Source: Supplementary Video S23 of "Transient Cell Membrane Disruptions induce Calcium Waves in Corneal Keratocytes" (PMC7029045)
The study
The authors use a multiphoton laser (820 nm, one full-power pulse on a 9 µm circle) to make a small membrane tear in one corneal stromal cell. They film calcium in that cell and its neighbours, in human and mouse cultures and in human corneal tissue, under different media and drugs.

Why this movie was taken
It belongs to a drug series on cultured primary mouse corneal stromal cells in DMEM medium. This one is most likely the AMG 9810 condition (10 µM, 30 min beforehand; a selective blocker of the TRPV1 channel); the treatment is inferred from the order of the movies. Green is the calcium dye Cal-520-AM, brighter when calcium inside the cell rises. The red circle marks the laser target on the source cell; the other cells are not targeted. Single panel, 20x objective, 50 scans at 1 per second (about 50 s). No clock or scale bar is printed. The moment of the laser pulse is not stated. The grey strip at the left edge is not part of the cells.

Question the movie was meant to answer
With this drug present, does calcium change in the targeted cell and in other cells after the laser wound, and if so when and where?

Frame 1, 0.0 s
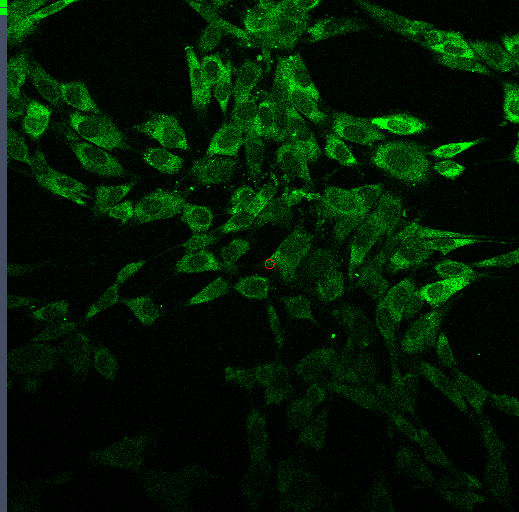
These are cultured mouse corneal stromal cells, the fibroblast-like relatives of the keratocytes that maintain the cornea's collagen matrix, and they lie in a loose network, many touching through their flanks or thin processes. Such cells normally hold cytosolic calcium near 100 nM, against millimolar calcium outside and a large store in the endoplasmic reticulum. A membrane tear should therefore let calcium pour in, which in other cells triggers membrane resealing. Neighbours could be recruited through gap junctions or by released ATP acting on purinergic receptors, and calcium-permeable channels such as TRPV1 might contribute. If AMG 9810 is indeed present, the experiment asks whether the response of the wounded cell or its neighbours needs TRPV1.

The network looks at rest. Cal-520 reports low, fairly even signal in most cell bodies, with many nuclei darker than the surrounding cytoplasm, and no group of bright cells surrounds the target. The target sits at the edge of an elongated cell that is no brighter than its neighbours, so no wound response is visible yet. A few compact cells far from the target are brighter; they may have higher calcium, but thicker cell bodies or heavier dye loading would look the same in one frame. Uneven loading or focus could likewise explain the dimmer cells on the other side of the target.

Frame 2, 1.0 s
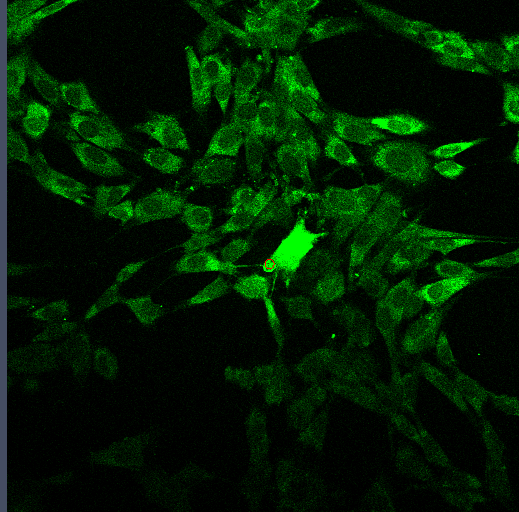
The wound has opened the targeted cell to calcium: between these two scans Cal-520 goes from resting level to saturation through its whole body, nuclear region and fine processes. Influx through the tear probably dominates, perhaps amplified by store release; saturation hides the true peak. A small bright-rimmed profile at the target may be a membrane bleb or swelling at the injury.

Three untargeted cells are already responding strongly. The compact cell beside the target more than doubles its signal, its nucleus no longer dark, while one across the gap and a spindle-shaped cell brighten most at their wound-facing ends. Thin processes running from these last two toward the target now show up, which favours calcium entering through processes the laser hit, or spreading through contacts.

A much fainter rise appears in many other cells within the same scan, by roughly 30-40% in a small oval cell and a round cell close by and fading outward over more than 100 µm. Diffusing ATP could not travel that far in a second, so a direct physical effect of the pulse or stray light may contribute. If AMG 9810 is present, the early rises persist despite TRPV1 block, though their size needs a control.

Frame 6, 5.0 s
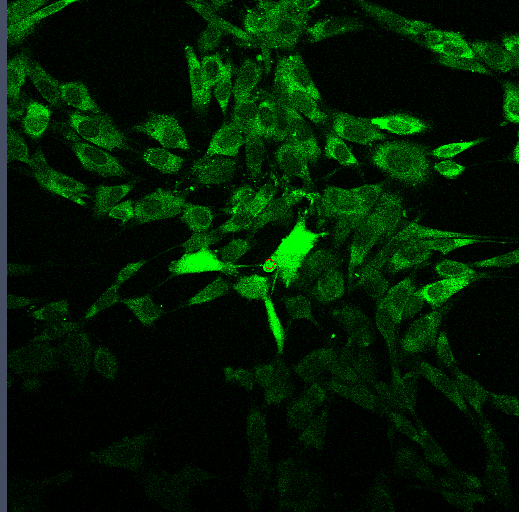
The two untargeted cells joined to the wound by thin processes now carry calcium waves through their bodies. In the cell across the gap, Cal-520 stays concentrated at the wound-facing end until 2 s, then sweeps through the body and nuclear region by 3 s and nears saturation by 4-5 s. That late acceleration suggests regenerative release from the endoplasmic reticulum, probably through IP3 receptors, rather than passive diffusion alone. The spindle cell fills from its near end to its far end in a steadier advance, mostly complete by 4 s, so continued entry could contribute there.

The targeted body is still essentially saturated, so recovery has barely begun. A patch at its lower end behaves differently: only moderately bright at 1-3 s, it rises steeply at 4-5 s, as a filling bleb or an overlapping cell might. The compact neighbour holds its smaller rise. Elsewhere the faint first rise develops into no wave. Diffusing ATP could have reached close cells by now, so this strengthens the case for process hits or contacts, although unequal receptor expression could also explain it. If AMG 9810 is present, these waves do not require TRPV1.

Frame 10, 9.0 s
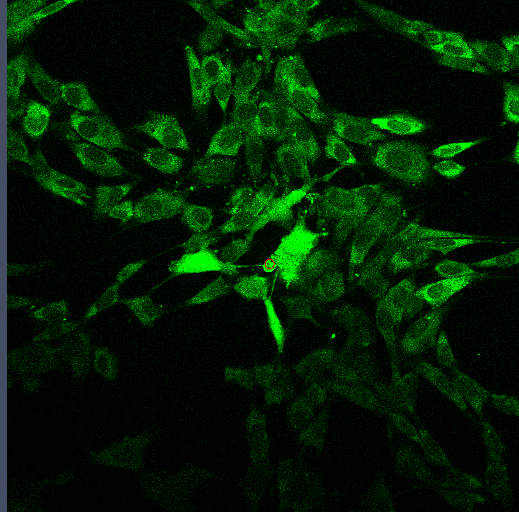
The wound signal has now recruited a later responder, an elongated cell lying past the far tip of the targeted cell. Cal-520 first jumps at 6 s in the part of this cell nearer the wound site, across a cell-free gap. By 8 s a second, stronger focus appears beside the targeted cell's fine terminal processes, and by 9 s the bright region fills much of the body and enters a thin process leading away. A delay of about 5 s after the wound argues against a direct laser hit here. Two starting places suggest two inputs, such as ATP crossing the gap and IP3 or calcium passing at the tip, or two overlapping cells; either input probably triggered store release. No junction is resolved, and many cells equally close show no wave, so coupling or receptor sensitivity probably differs between cells.

The targeted cell is slightly less saturated and grainier, suggesting calcium clearance is starting to outpace entry, though dye leak or bleaching could contribute. The patch at its lower end still brightens, and a cell touching that end begins a slow rise from their shared border. The two early process-linked responders remain high. If AMG 9810 is present, delayed spread also survives TRPV1 block.

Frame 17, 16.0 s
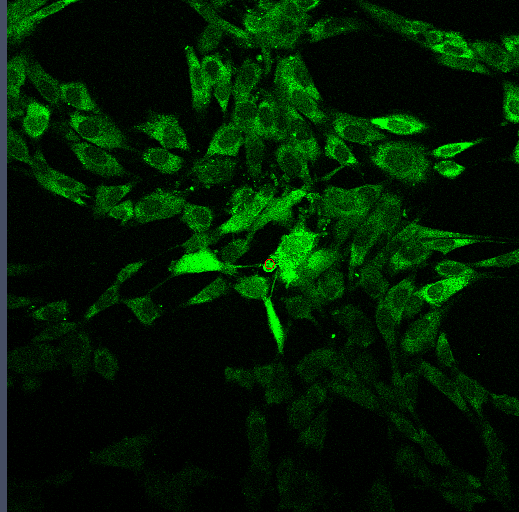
The targeted cell is now clearing calcium while the wound signal passes weakly to more cells. Cal-520 falls from saturation across most of the targeted body, as expected if the tear is closing or narrowing and calcium pumps are catching up. Dye leaking through the tear could also dim it, so resealing is not proven. The patch at its lower end does the opposite, rising to a bright plateau by about 11 s, so it does not share the body's recovery.

The delayed elongated responder peaks at about 9-11 s and fades through 16 s, a short transient typical of store release followed by reuptake. As it fades, the region along its flank, probably an overlapping neighbour, brightens from about 12 s. The cell touching the targeted cell's lower end, on the side away from the wound, roughly doubles its signal across this interval, without a sharp front. Both recruits lie against cells that responded earlier, which fits contact-mediated relay, though local ATP could do the same.

The two process-linked cells stay high, suggesting continued entry there. If AMG 9810 is present, this slower spread also continues despite TRPV1 block.

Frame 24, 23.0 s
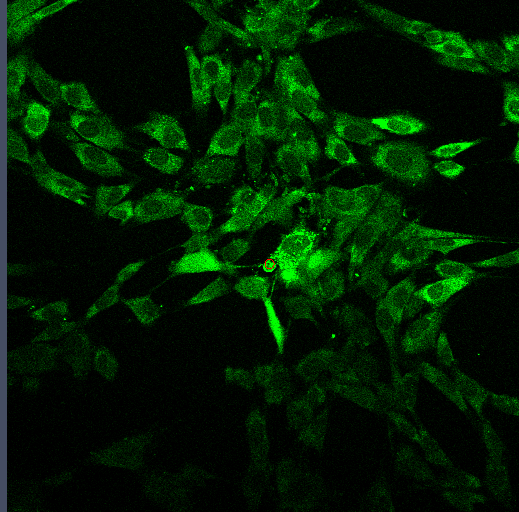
One more cell joins the response while the targeted cell keeps recovering. An elongated cell beyond the one touching the targeted cell, and lying against it, brightens at 17-18 s to about twice its resting Cal-520 signal, then begins to fade. Its late, brief rise next to an already active cell fits relay through contact or local ATP triggering store release.

In the targeted cell, Cal-520 dims further over the nucleus, which reappears as a dark oval by 21-23 s, while bright grains remain in the surrounding cytoplasm. The grains are probably dye in mitochondria, endoplasmic reticulum or vesicles, and some may be organelles that took up calcium. Pumping after partial resealing would explain the fall, but so would dye escaping through an open tear. The cell's lower end stays bright with no matching decline, so calcium may still be entering there, or an overlapping cell may contribute.

The cell touching that end continues its slow rise, brightest nearest the targeted cell. The first elongated responder and its flanking neighbour both fade, so relay past the far tip is ending. The spindle cell stays high, while the cell across the gap begins to dim, suggesting clearance is now outpacing entry there.

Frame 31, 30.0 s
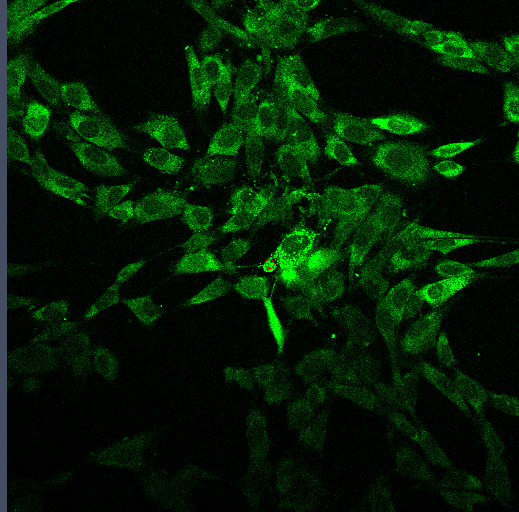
The cell across the gap is now recovering. After staying high since about 5 s, its Cal-520 signal falls steadily from 23 to 30 s, over both the wound-facing end and the rest of the body, and has lost about two thirds of its rise. Pumps returning calcium to the endoplasmic reticulum and out of the cell probably now exceed release and entry, and any continued entry applied at most to its plateau. Dye loss could add to the fall, but the signal has not dropped below where it began. The spindle cell remains bright, so it either still admits calcium or clears it more slowly.

The targeted cell's cytosol and nucleus dim further between its bright grains, while its lower end stays high. The cell touching that end remains elevated and slightly brighter, still without a sharp wave, consistent with slow local transfer or entry. The brief responder lying beyond it fades to near rest by about 26 s. No clear new responders appear, so spread is now confined near the wound while recovery proceeds cell by cell.

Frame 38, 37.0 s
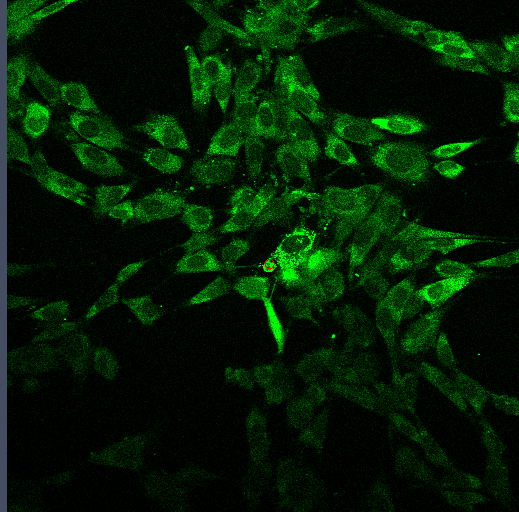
The wounded network is mostly in slow recovery. In the targeted cell, diffuse Cal-520 signal falls further over the nucleus and between the bright grains, and the bright lower end starts to shrink. Continued pumping after at least partial resealing fits this, but dye escape through the tear still could too. The grains barely dim as the cytosol does, which supports dye or calcium held in organelles rather than free in the cytosol.

The cell across the gap regains a darker nucleus and nears its starting level, so its recovery is almost complete. The spindle cell holds its very bright plateau with no measurable fall, so entry and clearance still balance there at high calcium, although near-saturation could hide a small change. The cell touching the targeted cell's lower end has stopped rising and may be starting to fade.

The compact cell beside the wound, which had faded slowly since about 8 s, reverses and brightens by about 10% from 33 s. This small second rise could reflect renewed entry, a late message from the wound or slow store-operated refilling; its cause is not shown.

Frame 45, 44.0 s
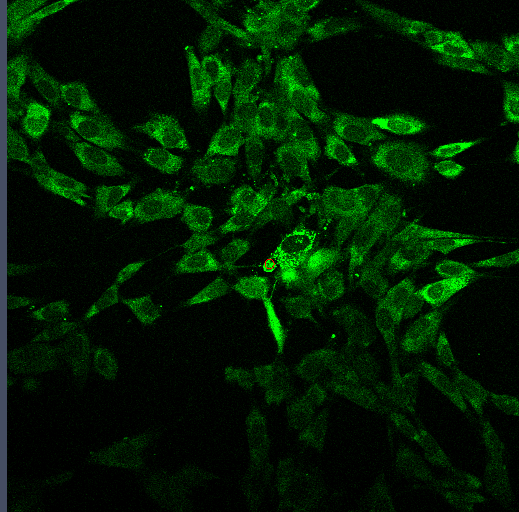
The wound response is now almost all recovery, and no new cell joins it. The lower end of the targeted cell, the last region there to stay bright, now loses Cal-520 signal steadily and shrinks to a smooth, rounded patch. The rest of that cell keeps sharp bright grains around a dark nucleus, so its diffuse signal has fallen much further than its organelle signal. This smooth patch lacks those grains, which makes a swollen bleb or an overlapping cell more likely than calcium trapped in one part of the targeted cytosol.

The cell touching that end fades slightly, as expected if its supply of calcium or messenger is waning and its pumps are catching up. The spindle cell begins to dim, but only a little, and stays the brightest untargeted responder, so its clearance is slow or some entry persists. The bright-rimmed profile at the wound remains, so membrane there has not visibly returned to normal.

The compact cell beside the wound holds its small second rise rather than resuming its fade, so its calcium has not yet settled.

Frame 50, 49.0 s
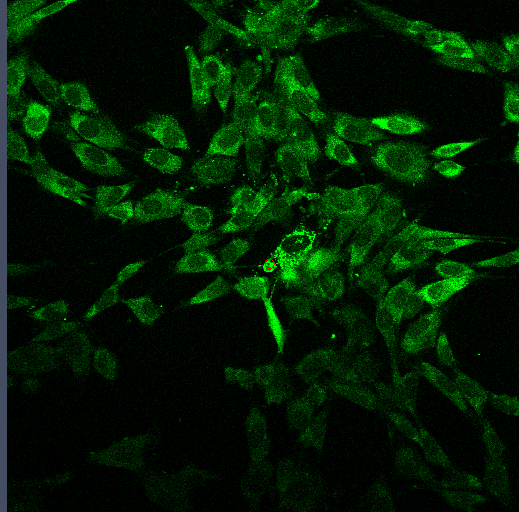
The wounded network keeps recovering slowly, with no new wave or clear new responder. In the targeted cell, the diffuse Cal-520 signal over the nucleus and between the bright grains falls a little further. The nucleus now looks at least as dark as those of quiet cells and is back near its own starting level. Calcium pumping after resealing could bring it exactly there, but dye escaping through the tear or lost to bleaching could produce the same fall, so the signal cannot show whether the tear has closed. The grains persist, as expected for dye held in organelles.

The smooth patch at the cell's lower end and the cell touching it dim slightly. The spindle cell is still bright at the end, so its calcium clearance remains incomplete.

Calcium therefore rose in the targeted cell within one scan, then strongly in selected neighbours over about 18 s, while most cells showed no more than a faint early rise. If AMG 9810 is present, TRPV1 is not essential for this response, but only a matched control could show whether the drug reduces it.

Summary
Corneal stromal cells keep cytosolic calcium low, so a membrane tear lets it rush in. Cal-520 rose from rest to saturation throughout the targeted cell between 0 and 1 s, probably mainly by influx. By 1 s a compact neighbour and two cells with thin processes reaching the wound were also responding strongly, and many other cells showed a faint rise that weakened with distance. The cell across the gap filled from its wound-facing end by 4–5 s, accelerating late, as expected if its stores added calcium. The signal then spread selectively: an elongated cell past the targeted cell's far tip rose from 6 to 10 s, its flanking neighbour from about 12 s, and a cell touching the targeted cell's lower end slowly from about 5 s. A last cell beyond that one flashed at 17–18 s. Contacts, local ATP or both could carry this. Recovery differed between cells. The cell across the gap neared its starting level by 37 s, whereas the spindle cell was still bright at 49 s. The targeted cell's diffuse signal fell back to about its starting level, leaving bright grains around a dark nucleus, through calcium clearance, dye loss or both.

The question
Yes, calcium changes in both the targeted cell and others. The targeted cell rises by 1 s, its process-linked neighbours at 1–5 s, and selected cells beyond its far tip and beside its lower end at about 5–18 s. Most of the network shows no wave. The 0, 1, 5, 9, 16 and 23 s frames show the spread, and 23–49 s show recovery. The movie answers when and where clearly, within one-second sampling, but the drug's effect only partly. If AMG 9810 is present and blocking, TRPV1 is not essential for either the first rise or the spread. In the paper's untreated mouse movie (S21) the targeted cell also saturates within one scan, and separate cells more than 100 µm away respond strongly at about 10–17 s. Here the strong responders' cell bodies lie within roughly 75 µm of the wound. That narrower spread would fit a partial block, but one field of each, with different cell layouts, cannot show it.

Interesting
Two of the earliest strong responders have processes reaching the wound, while a closer small oval cell shows only a weak, fading rise. The laser may have hit those processes, or contacts may carry the signal. I am confident of the pattern, not the cause. Aiming beside the processes, and separately applying apyrase or a gap-junction blocker, would separate direct hits, ATP and coupling.

Cells near the wound, such as the spindle cell and the one touching the lower end, stay high for tens of seconds, whereas the later recruits farther out give short transients. In mechanically stimulated astrocytes, lasting rises spread nearby through gap junctions and brief ones spread farther through ATP [PMC5640625]. The same division is possible here but untested, and a leaking process could equally keep the spindle cell bright. Removing external calcium after the initial rise would test for continued entry.

In the targeted cell, grains persist while the nucleus darkens to its starting level, so clearance alone could explain the fall and dye loss is not needed, though not excluded. In the untreated movie the wounded cell's nuclear region ends at about half its starting brightness, which does point to dye loss there. Falling signal therefore need not mean resealing. An impermeant dye added after wounding, a calcium-insensitive cytosolic dye and mitochondrial or lysosomal markers would test this.

